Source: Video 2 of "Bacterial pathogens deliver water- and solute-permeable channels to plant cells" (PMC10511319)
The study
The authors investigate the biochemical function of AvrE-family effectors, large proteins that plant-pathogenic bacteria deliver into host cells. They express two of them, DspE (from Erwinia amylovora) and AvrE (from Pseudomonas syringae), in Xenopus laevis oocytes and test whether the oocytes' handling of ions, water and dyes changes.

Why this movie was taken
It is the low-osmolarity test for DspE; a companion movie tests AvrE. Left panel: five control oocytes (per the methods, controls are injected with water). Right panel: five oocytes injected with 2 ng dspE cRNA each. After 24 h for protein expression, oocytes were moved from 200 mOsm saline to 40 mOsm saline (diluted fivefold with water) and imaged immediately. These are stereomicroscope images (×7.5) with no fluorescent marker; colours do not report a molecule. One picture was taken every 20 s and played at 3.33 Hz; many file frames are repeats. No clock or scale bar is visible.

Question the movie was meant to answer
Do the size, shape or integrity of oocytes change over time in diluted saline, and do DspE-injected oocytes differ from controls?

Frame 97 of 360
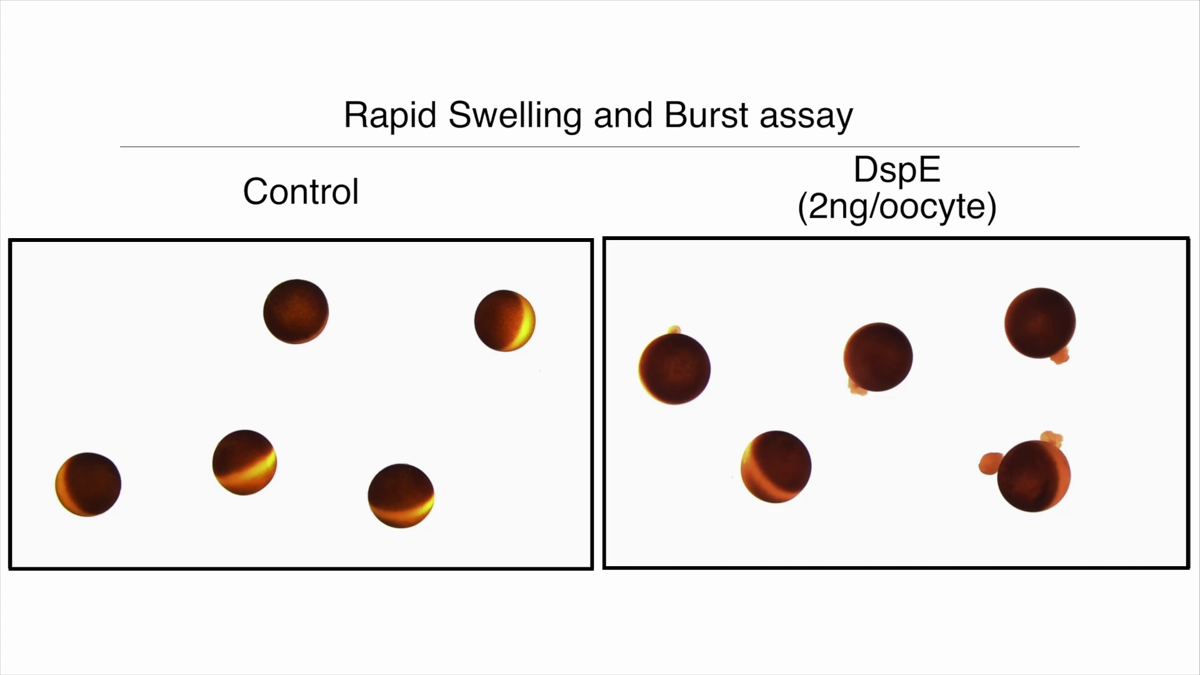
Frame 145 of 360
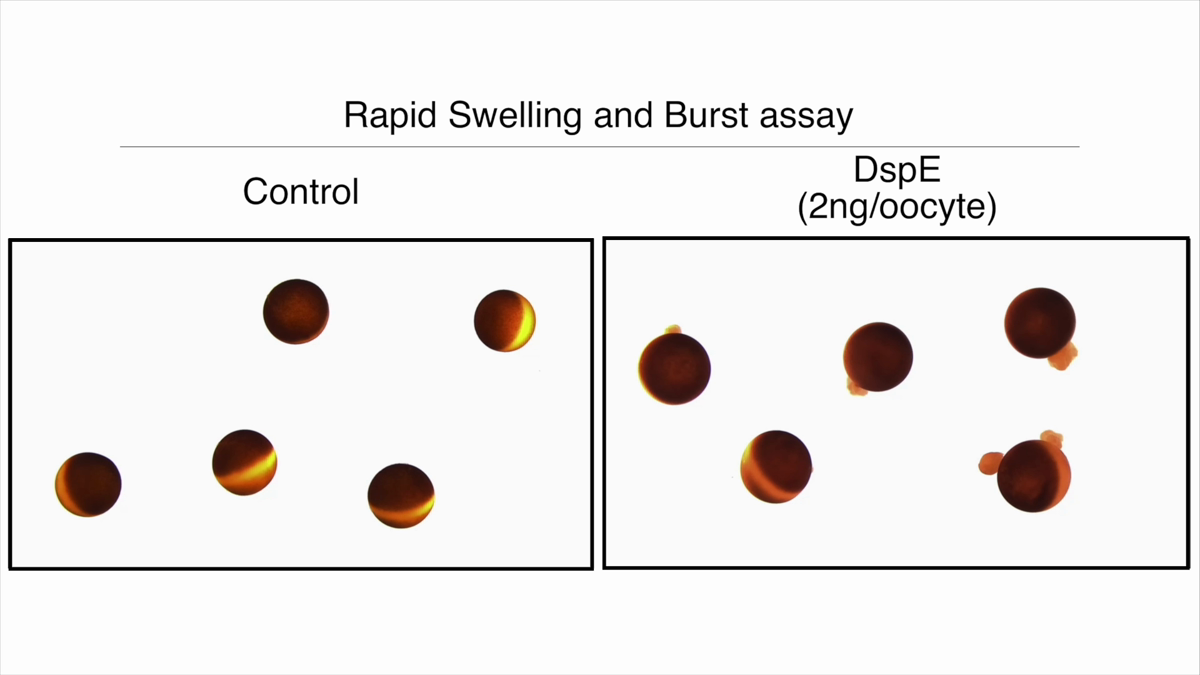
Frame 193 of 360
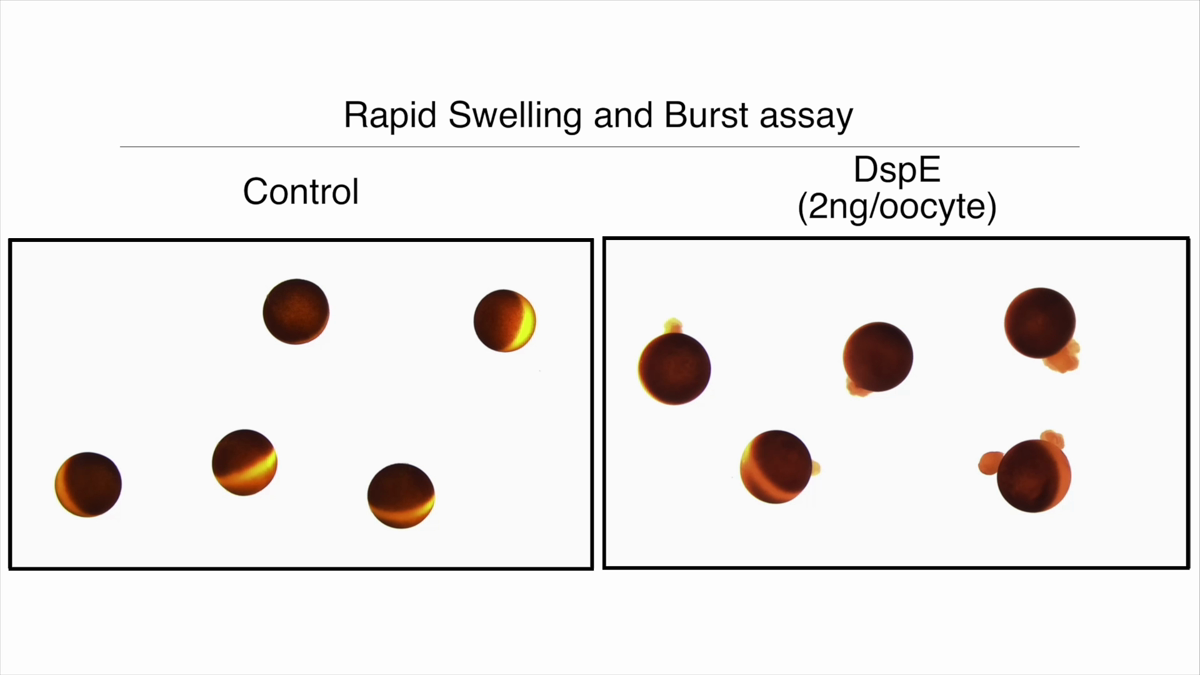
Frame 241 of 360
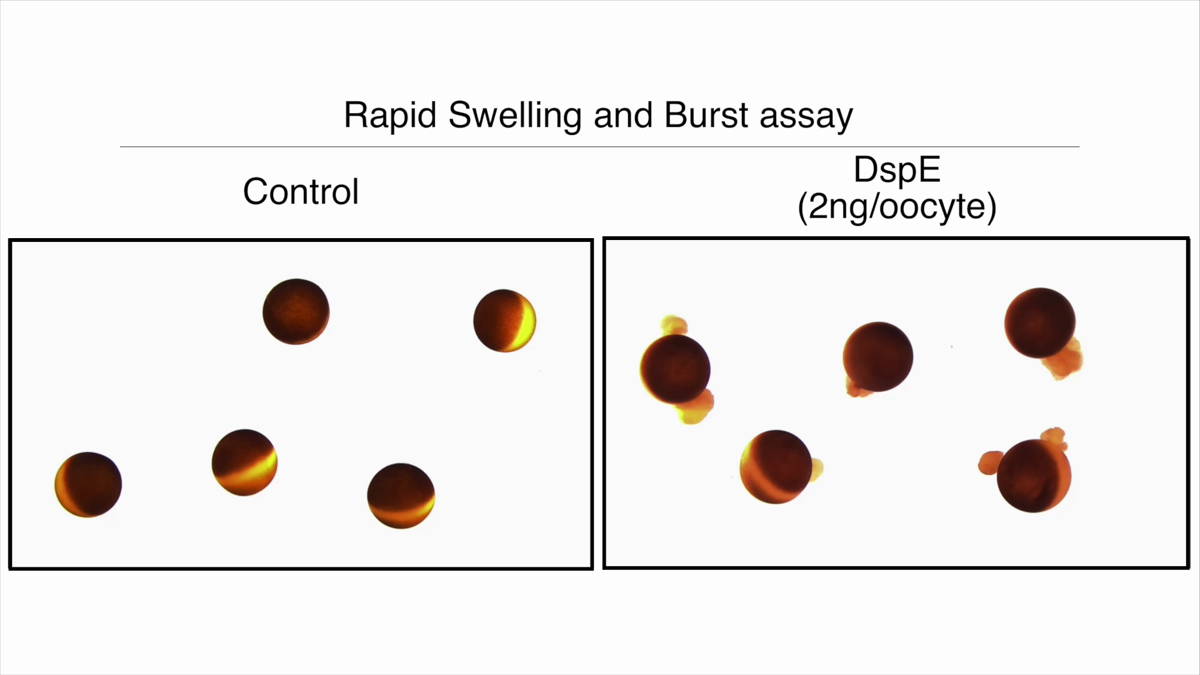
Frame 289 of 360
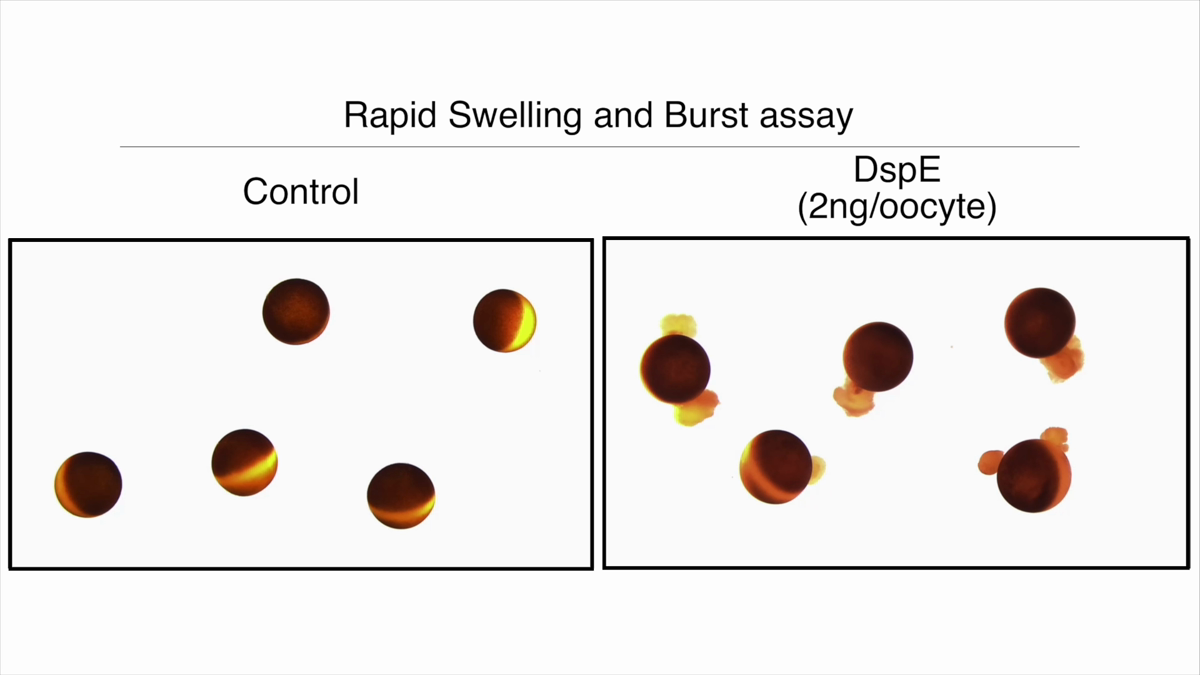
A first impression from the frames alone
A breached oocyte stops leaking for minutes, its escaped clump becomes denser, then it discharges again through the same opening. Seen: a pale, ragged clump appears by about frames 91-121. It then barely grows until about frame 241 and looks denser and more compact. By frame 262 it is stretched into a dense, necked mass, and by frames 272-282 a paler fan surges out. The earlier measurements have the body widening through the stall and no longer widening after release, so water kept entering while the exit was closed. Established: Xenopus oocytes have calcium-dependent wound responses, and cytoplasm exposed to calcium can form plugs. Inference: the exudate may act as a pressure-relief valve that sets, holds and fails. The densening could be gelation, contraction of exuded cytoplasm, or thick yolk filling it from behind.

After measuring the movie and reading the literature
A burst frog egg leaks in spurts
One frog egg cell made leaky by a bacterial protein spilled its contents in bursts separated by minutes of slow seepage; its spilled clump grew and darkened meanwhile, so the claim that the hole closed is not supported.

What cannot be settled comes first. Showing that the hole closed needs a dye-leak test, and showing why needs calcium or cytoskeleton changes. This movie has neither, and what can be measured goes against closure for the whole interval.

The first reader did see something real. The central DspE oocyte (1 of 1 named) empties in steps: a spurt, about six slow minutes, then a much larger discharge at about the same place, and later another pause and renewal. There are 45 real pictures, 20 s apart.

But the leak did not visibly stop. Between frames 104 and 240 the clump's light absorption doubled and its area grew by more than half, in 12 of 12 mask settings, while an empty sector stayed at zero. Simple shrinkage would keep material constant and reduce area. Instead material increased in every inner shell, and a dense base moved outward before release. Thick cytoplasm filling the clump from behind is the simplest reading, although flow itself was not tracked and rotation could add to it. Only frames 200-232 approach standstill.

The body widened during this phase, but that does not show a closed exit: unbreached controls widened at about the same rate, and the DspE oocyte that breached last widened faster. In the one neighbour that opened a second breach, the older leak stopped gaining material as the body shrank, fitting shared pressure.

How general is it? With a rule set after the fact, 6 of 11 leak sites show spurt, pause and spurt: 3 of 7 DspE and 3 of 4 AvrE, one of them weak; 5 of 11 do not. Densening is narrower still, clear in only 1 of the 6. One AvrE bleb lost both area and material during its pause, and another clump spread with little added material. Both count against extending the backfill explanation beyond the central cell. In one AvrE oocyte the later release seems to come from beside the first bleb. No control showed exudate (0 of 10).

The paper reports bursting mainly at the injection site and plots volume to 8 min, before the second discharge. The other oocyte figures opened and the blot supplement do not show exudate. The nearest opened study describes lipid vesicles that repeatedly swell, burst, partly empty and reseal. What is left is a description of stepwise extrusion in a viscous whole cell. I put ordinary pressure-driven extrusion past a partial obstruction at 70% for the central cell, and a cytoplasmic plug that sets and yields at 13%.

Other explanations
1. Exit truly sealed by a gelled plug or calcium-dependent repair, then failed. Needs a dye-leak test and external calcium removal: not possible here. For: slow phase, near-standstill at 200-232, abrupt release, widening body. Against: material doubled and swelling slowed. Sealed throughout about 5%; brief seal or partial setting about 15-20%.
2. Contraction or gelation of escaped cytoplasm. Pure shrinkage predicts falling area at constant material; the central clump shows neither. An older clump did not darken unaided (0.427 to 0.418; 1 of 1 tested). For: one AvrE bleb did shrink, though it lost material too. About 7% as the main cause in the central oocyte.
3. Lighting, focus, compression or threshold. 12 of 12 settings, 3 of 3 channels, empty sector zero. Under 3%.
4. Rotation or overlap revealing hidden exudate. Body centre moved under 1 px, but rotation of a dark cell cannot be followed. Could contribute to the doubling; about 10%.
5. A neighbouring second hole. Not excluded; one AvrE oocyte looks like this.

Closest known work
Nearest opened: PMC4197780 (passages). Giant lipid vesicles in a hypotonic bath swell, burst, lose part of their contents, reseal within about 1 s and repeat. Same: water-driven stepwise release. Differs: bare lipid with full resealing and size oscillation; here viscous whole cells, slow seepage and no demonstrated resealing. Left as new: only the kinetics, stepwise extrusion in 5-6 of 11 leak sites of DspE or AvrE oocytes; no mechanism.
PMC10511319 (source, passages and figures opened): same cells bursting at the injection site; no exudate kinetics.
PMC9774297 (passages opened): overactivated Xenopus eggs swell and leak ATP; no pulsed extrusion.
PMC5082891 (listing only): nystatin pores give blebs and ruptures in CHO cells, with an osmotic model.
PMC6636100 (listing only): mentions the actomyosin repair ring of wounded Xenopus oocytes; bears on rival 1.

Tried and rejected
A check printed nothing and was redone on crops. The whole-clump totals and middle plot of a check wrongly included the body and were discarded; shell sums, radius slopes and kymograph kept. Constant 639, 720, 760 and 950 px2 areas in a check are frame-border pixels; after border exclusion 9 of 10 controls read zero. The stepwise rule of a check was set after seeing the central oocyte and takes the best window per site, so its count favours steps. Radius fits after large AvrE bursts are unreliable. Lighting, threshold, single-colour effect, self-darkening and shrinkage were tested and rejected for the central clump; rotation could not be tested.

